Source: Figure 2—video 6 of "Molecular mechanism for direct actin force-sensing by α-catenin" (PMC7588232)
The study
The authors use purified proteins, not cells, to test whether force on actin filaments changes how the actin-binding domains (ABDs) of the adhesion proteins α-catenin and vinculin bind them. In their TIRF assay, myosin motors fixed at random on a coverslip hold non-stabilised actin filaments. Without ATP the motors are in rigor and anchor the filaments; ATP activates them.

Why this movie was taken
The main assay mixes myosin V (plus-end directed) and myosin VI (minus-end directed) so that they can pull against each other. Here only myosin VI is present, as a single-motor comparison. Left panels: rhodamine-labelled actin. Right panels: wild-type human α-catenin ABD, Halo-tagged and labelled with JF-646, 2 µM in solution. Top: without ATP; bottom: with 100 µM ATP, recorded afterwards in the same chamber. The printed clock runs from 0 to 99 s; the methods give one image every 2 s. Scale bar 20 µm.

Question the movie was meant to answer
With myosin VI alone, how do the actin filaments and the α-catenin ABD signal on them compare without and with ATP?

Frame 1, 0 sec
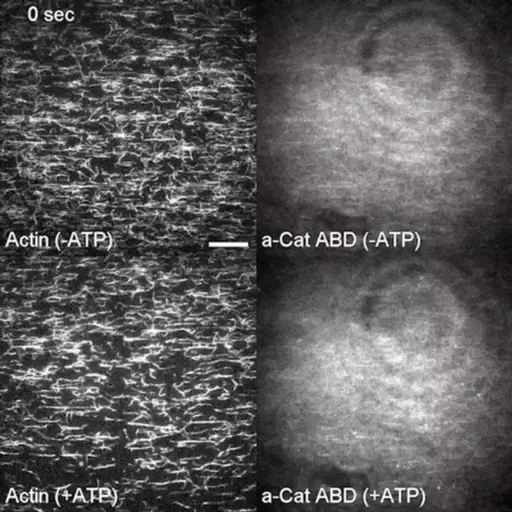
Myosin VI heads fixed to the glass hold a carpet of purified actin filaments, while the α-catenin actin-binding domain (ABD) diffuses above and can bind along them. In cells, α-catenin links cadherin adhesions to actin, and optical-trap work has shown that its bond with actin lasts longer under force. Without ATP, myosin VI should stay locked in rigor, so the filaments are anchored but not actively pulled. With ATP, each head steps toward the minus end, and because it cannot move, it should drive the filament plus-end first. With no myosin V pulling the other way, sustained tension should be low, though unevenly stepping heads could still strain a filament locally.

At this starting point, both conditions hold a dense actin layer, its filaments bent in places but mostly lying along one axis, probably set by flow during loading. The ATP field looks somewhat sparser, with thicker strands and clearer gaps, so motors may already have rearranged or lost filaments before recording began; one frame cannot show motion. The ABD gives mainly a diffuse signal in both, as expected with 2 µM free in solution, with only faint streaks along the filament axis suggesting weak binding. Its broad bright patch and rings reflect uneven illumination, not binding.

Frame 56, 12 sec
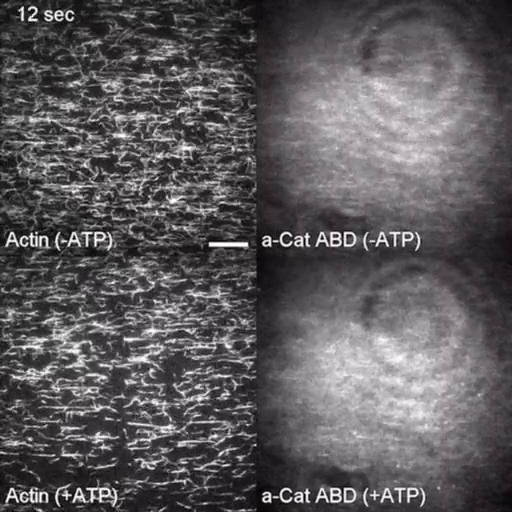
With ATP, myosin VI is loosening the actin layer rather than carrying it along. Most filaments keep their place to within about 0.1 µm over these 12 s, but some weakly held pieces vanish: at the central gap a slanting filament loses its bent outer arm, and lower down a short strand lets go of the tip of a straight filament. Roughly 2% of the traced filament length disappears while less than 1% appears in new places, so loss outweighs relocation. Without ATP, loss is about ten times smaller and the same bends and crossings remain, as expected of rigor heads pinning filaments at many points.

Single myosin VI molecules at 100 µM ATP should take about two steps a second (from rate constants in PMC3601099), or tens of nanometres per second. A freely gliding filament would thus have moved most of a micrometre by now. Few here did, so most are probably held by heads still bound while others step. The missing ends may have broken off, depolymerised or swung out of the thin TIRF layer; the frames do not separate these.

The α-catenin ABD streaks lie along the filaments in both conditions, about a tenth or less above the diffuse signal, so the weak binding is real. It does not grow where actin changed.

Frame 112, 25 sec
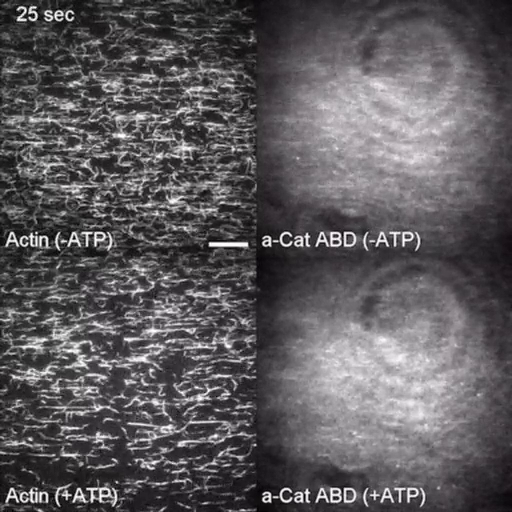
With ATP, myosin VI still shifts only a few short, poorly held pieces. Around the central and lower gaps some free ends and thin links disappear and others come into view, while most long strands, including straight ones lower in the field, stay in place. Losses are only slightly larger than gains over these 13 s, so the net thinning is small, about 2% of the traced filament length since the start. Without ATP, the network stays fixed.

Myosin VI binds ATP slowly: measured rate constants give a wait of roughly 0.3 s in rigor at 100 µM, longer than the wait for ADP release (PMC3601099). That is short beside this interval, but with many heads on each filament some will be in rigor at any moment and can brake those that step. Short stretches could then be strained or buckled, without an opposing motor keeping the whole filament taut.

The α-catenin ABD still shows only faint streaks along actin over its diffuse signal in both conditions, with no gain with ATP. Motor activity at this level has therefore produced no detectable increase in binding.

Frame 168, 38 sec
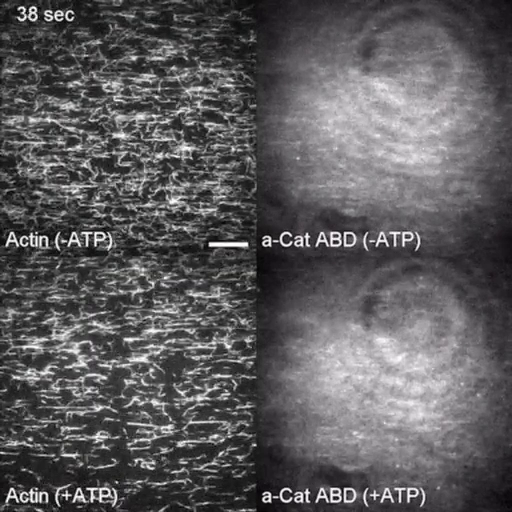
With ATP, myosin VI acts unevenly: one filament seems to slide while another loses its end. Beside the central gap, the slanting filament advances along its own length into the cleared space by nearly a micrometre, some tens of nanometres per second. That is about the pace expected of myosin VI heads pushing a weakly held filament, although its rear end is hidden in a bright bundle. Low in the field, a filament that was already coiled at the start loses the long wavy arm leading away from it, between about 30 and 35 s. Nearby straight filaments hardly move, and the rigor network again holds its shape.

The coil does not brighten as its arm goes, so the arm was probably not wound into it; it more likely broke off or left the TIRF layer. A standing coil still implies slack or compression rather than tension. In related work, myosin VI heads bound to actin are proposed to act as tethers that put the stretch between them and stepping heads under compression (PMC13233326), which fits the braking idea.

About 4% of the traced filament length has now gone. The α-catenin ABD gains nothing at the coil or along the sliding filament, although its diffuse signal could hide a small local change.

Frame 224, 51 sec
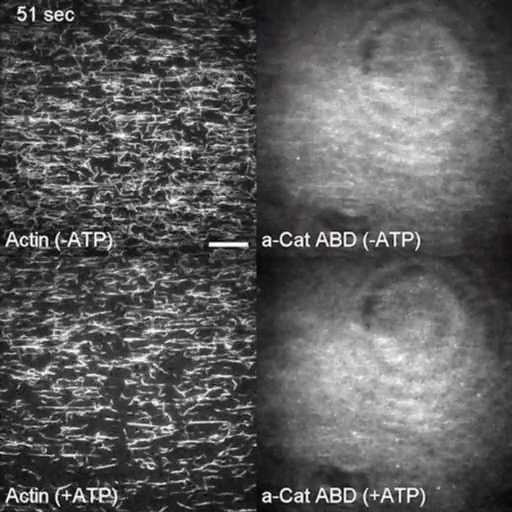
Myosin VI with ATP keeps up the same patchy activity, and its accumulated effect is now measurable: the actin layer is thinning. About 7% of the filament length traced at the start is gone and the gaps are wider, while the rigor network has lost none. The central slanting filament creeps a little farther into its gap, an arched strand comes into view beside the straight filament at the lower gap, and the coil low in the field stays crumpled. Most long filaments keep their places, so heads in rigor probably still restrain them.

The loss is not mirrored by filaments arriving elsewhere, so ends are probably detaching, breaking or depolymerising rather than gliding across the field. Bleaching is a poor explanation, because the filaments that stay keep most of their brightness and the rigor layer does not fade. The persistent coil fits compression or slack, since steady tension should pull out such bends; straight neighbours are not proof of tension, because flow alignment and many rigor attachments can also keep them straight.

The α-catenin ABD still does not rise with ATP. Its streaks are slightly stronger without ATP, so they probably reflect basal binding. The result fits a need for more sustained tension than myosin VI supplies alone, but this movie has no opposing-motor condition to test that.

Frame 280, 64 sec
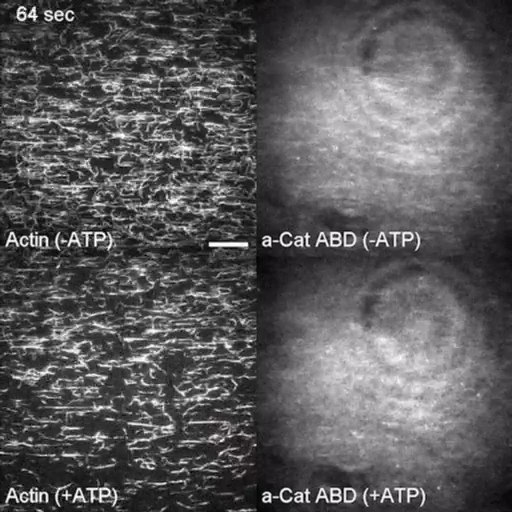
With ATP, myosin VI continues to undo weak connections between filaments. Low in the field, a thin link that joined one end of a long straight filament to a neighbouring bright tangle is gone by about 58 s, leaving that end bent down like a hook while the rest stays straight. The filament's other end was already curved into a tangle at the start, so that bend is not new. Beside the lower gap, the arched strand keeps changing its length and shape. Most other filaments keep their places, thinning reaches about 9% of the starting filament length, and the rigor network is unchanged.

The link probably broke or was released once too few heads held it. If it had been carrying tension, the freed end could have recoiled into its bend, but a hook is equally expected where heads push an unevenly held end. Straightness of the remaining shaft therefore still does not show tension, because the heads along it could hold it in line.

The α-catenin ABD shows no enrichment at the hook or at the arched strand and no rise with ATP. Releasing, bending and shifting actin have not visibly recruited it, although free protein could mask a small gain.

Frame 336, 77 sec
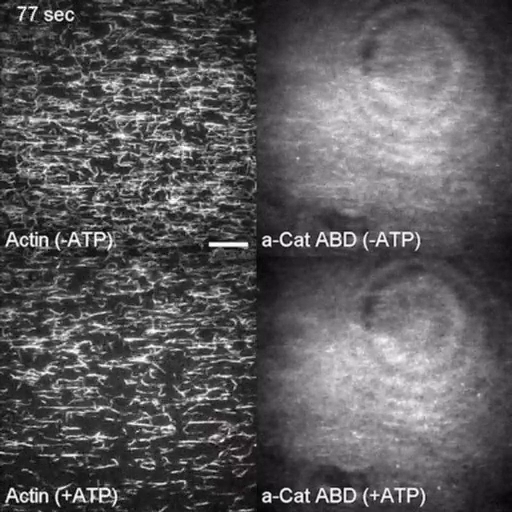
Myosin VI with ATP keeps reshaping short stretches of actin while the layer goes on thinning. Beside the lower gap, a strand becomes clearly visible from about 71 s between the tip of a straight filament and a nearby crossing, making a narrow wedge. A strand lay along the same path in the first seconds, so this may be the same filament settling back onto the surface or being caught again by heads, rather than a new buckle. The small coil low in the field opens into a smoother oval loop at 71 to 74 s, and another filament end reaches a little farther into the lower gap.

At the central gap, the slanting filament's visible tip retreats by about a micrometre at 67 to 69 s. That is far faster than its earlier advance, so the tip probably broke off or lifted away instead of being walked backward. Its straight shape cannot tell stretching from gliding along its length. Most long filaments stay put, and the rigor network is unchanged.

The α-catenin ABD shows no new streak at any of these filaments, and its overall level does not rise with ATP. If single filaments are briefly strained here, that has not produced detectable extra binding.

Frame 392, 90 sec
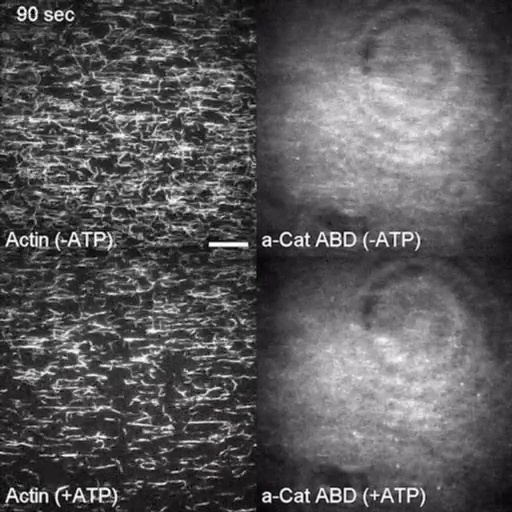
Myosin VI with ATP continues to release actin without contracting or aligning the layer. Little new filament appears in this interval, and the loss since the start reaches about 13% of the traced length. At the central gap, the slanting filament fades and seems to shorten at 82 to 83 s, shows its length again by 87 s, and is faint but still traceable at 90 s. It was therefore not lost; its outer part probably swings in and out of the thin TIRF layer because few heads hold it, though compression of the video can also hide a faint strand. A filament held under steady tension should not come and go like this. Beside the lower gap, the strand and its wedge persist, while pieces of other filaments nearby disappear. Filaments held in rigor without ATP keep their places.

The α-catenin ABD stays diffuse with faint streaks in both conditions and does not brighten where actin changed; with ATP its signal on filaments is slightly weaker than at the start. After about 90 s, myosin VI activity alone has still produced no detectable extra binding, and slow ABD accumulation now looks less likely, at least on this timescale.

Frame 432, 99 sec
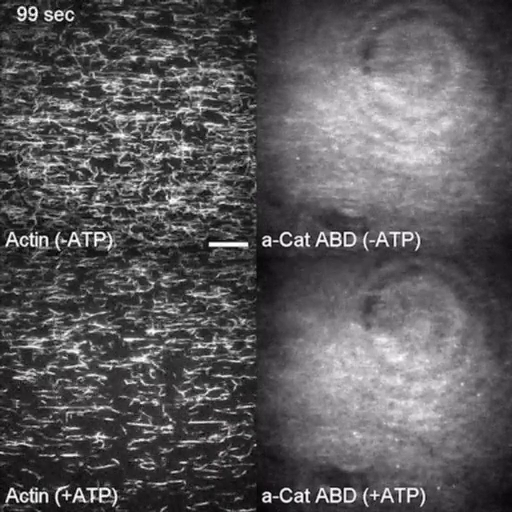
Myosin VI with ATP ends by losing more weakly held actin while most filaments stay in place. Beside the lower gap, the strand that formed the wedge disappears between 90 and 93 s, leaving little more than a stub by 99 s, and a long strand below loses its outer half; the straight filament between them hardly moves. The faint slanting filament remains visible at the central gap. The lost strands were probably broken, shortened or released once too few heads held them.

Over 99 s, about 14% of the traced filament length has gone with ATP. Roughly six times as much actin disappears from its original path as appears on new ones, and the surviving pieces are somewhat shorter. Without ATP, the rigor network loses essentially nothing. Myosin VI here thus mainly loosens and thins the layer, with sliding and bending confined to a few short stretches.

The α-catenin ABD stays diffuse with faint streaks in both conditions and shows no enrichment where actin changed; its contrast on filaments ends, if anything, lower with ATP. That fits binding needing more tension than one motor type supplies, but tension was not measured here, and the free protein and falling actin with ATP could hide a small gain. The mixed-motor assay is the necessary comparison.

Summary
Myosin VI heads fixed to glass hold purified, non-stabilised actin while the α-catenin ABD exchanges between solution and filaments. Without ATP, rigor heads pin the filaments, and the network keeps its bends and crossings from 0 to 99 s. With 100 µM ATP, most filaments still keep their places, but weakly held ends and links let go one after another: a bent arm at the central gap by 12 s, the arm of a coil at 30 to 35 s, a link beside a straight filament by 58 s, and a strand at the lower gap at 90 to 93 s. One slanting filament seems to slide into a gap at tens of nanometres per second, about the pace expected of myosin VI, before its tip retreats at 67 to 69 s.

The layer therefore thins steadily. About 14% of the traced filament length is gone by 99 s, roughly six times more than appears in new places, and gaps widen; the rigor layer loses essentially nothing. The ABD stays diffuse throughout, with faint streaks that do follow the filaments, and never gains with ATP.

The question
Without ATP, actin is dense and fixed; with ATP, it starts slightly sparser, moves locally and thins (compare 0, 51 and 99 s). The ABD is only about 7 to 10% brighter on filaments than between them in both conditions. That contrast falls from about 10 to 8% without ATP, largely because the diffuse signal rises, and from about 8 to 7% with ATP as actin is lost. The movie thus answers clearly that myosin VI activity produces no visible ABD enrichment. In the companion mixed-motor movie, by contrast, the displayed ABD signal is much brighter with ATP and follows the filaments more closely. Whether binding per filament is exactly unchanged is answered only partly, because free ABD, uneven illumination and unknown display scaling limit small differences. Tension was not measured. The ABD here is also free in solution, whereas optical traps pull directly on the bond (PMC9402232), so any force effect in this assay would most likely have to act through the filament.

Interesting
1. Actin is lost with ATP but not in rigor, mostly without reappearing elsewhere. Motor forces can buckle and break filaments in other assays (PMC7948409); release from the surface or depolymerisation of non-stabilised actin would look the same. Bleaching is unlikely to be the main cause, because surviving filaments dim only slightly. I am confident of the loss, not of its cause. Tests: track sparse filaments, compare phalloidin-stabilised actin, and reverse the recording order.

2. Few filaments glide, although stepping rates at 100 µM ATP (PMC3601099) predict several micrometres of travel in 99 s. In the companion myosin VI movie with vinculin ABD, filaments rearrange far more, so the motor itself need not be the limit. Too many heads in rigor, inactive heads or a difference between preparations could explain this; my confidence in any one is low. Tests: vary ATP and motor density, and repeat with no ABD and with each ABD in one batch.

3. ABD contrast on filaments is slightly lower with ATP, and more clearly so in the companion myosin V movie. Loss of actin is the simplest explanation, but ABD signal per actin signal is not higher with ATP either; rigor myosin altering the actin lattice is a speculative alternative. My confidence is low. Tests: measure ABD per actin on raw data, and compare rigor myosin with a passive actin tether, each with and without ATP.

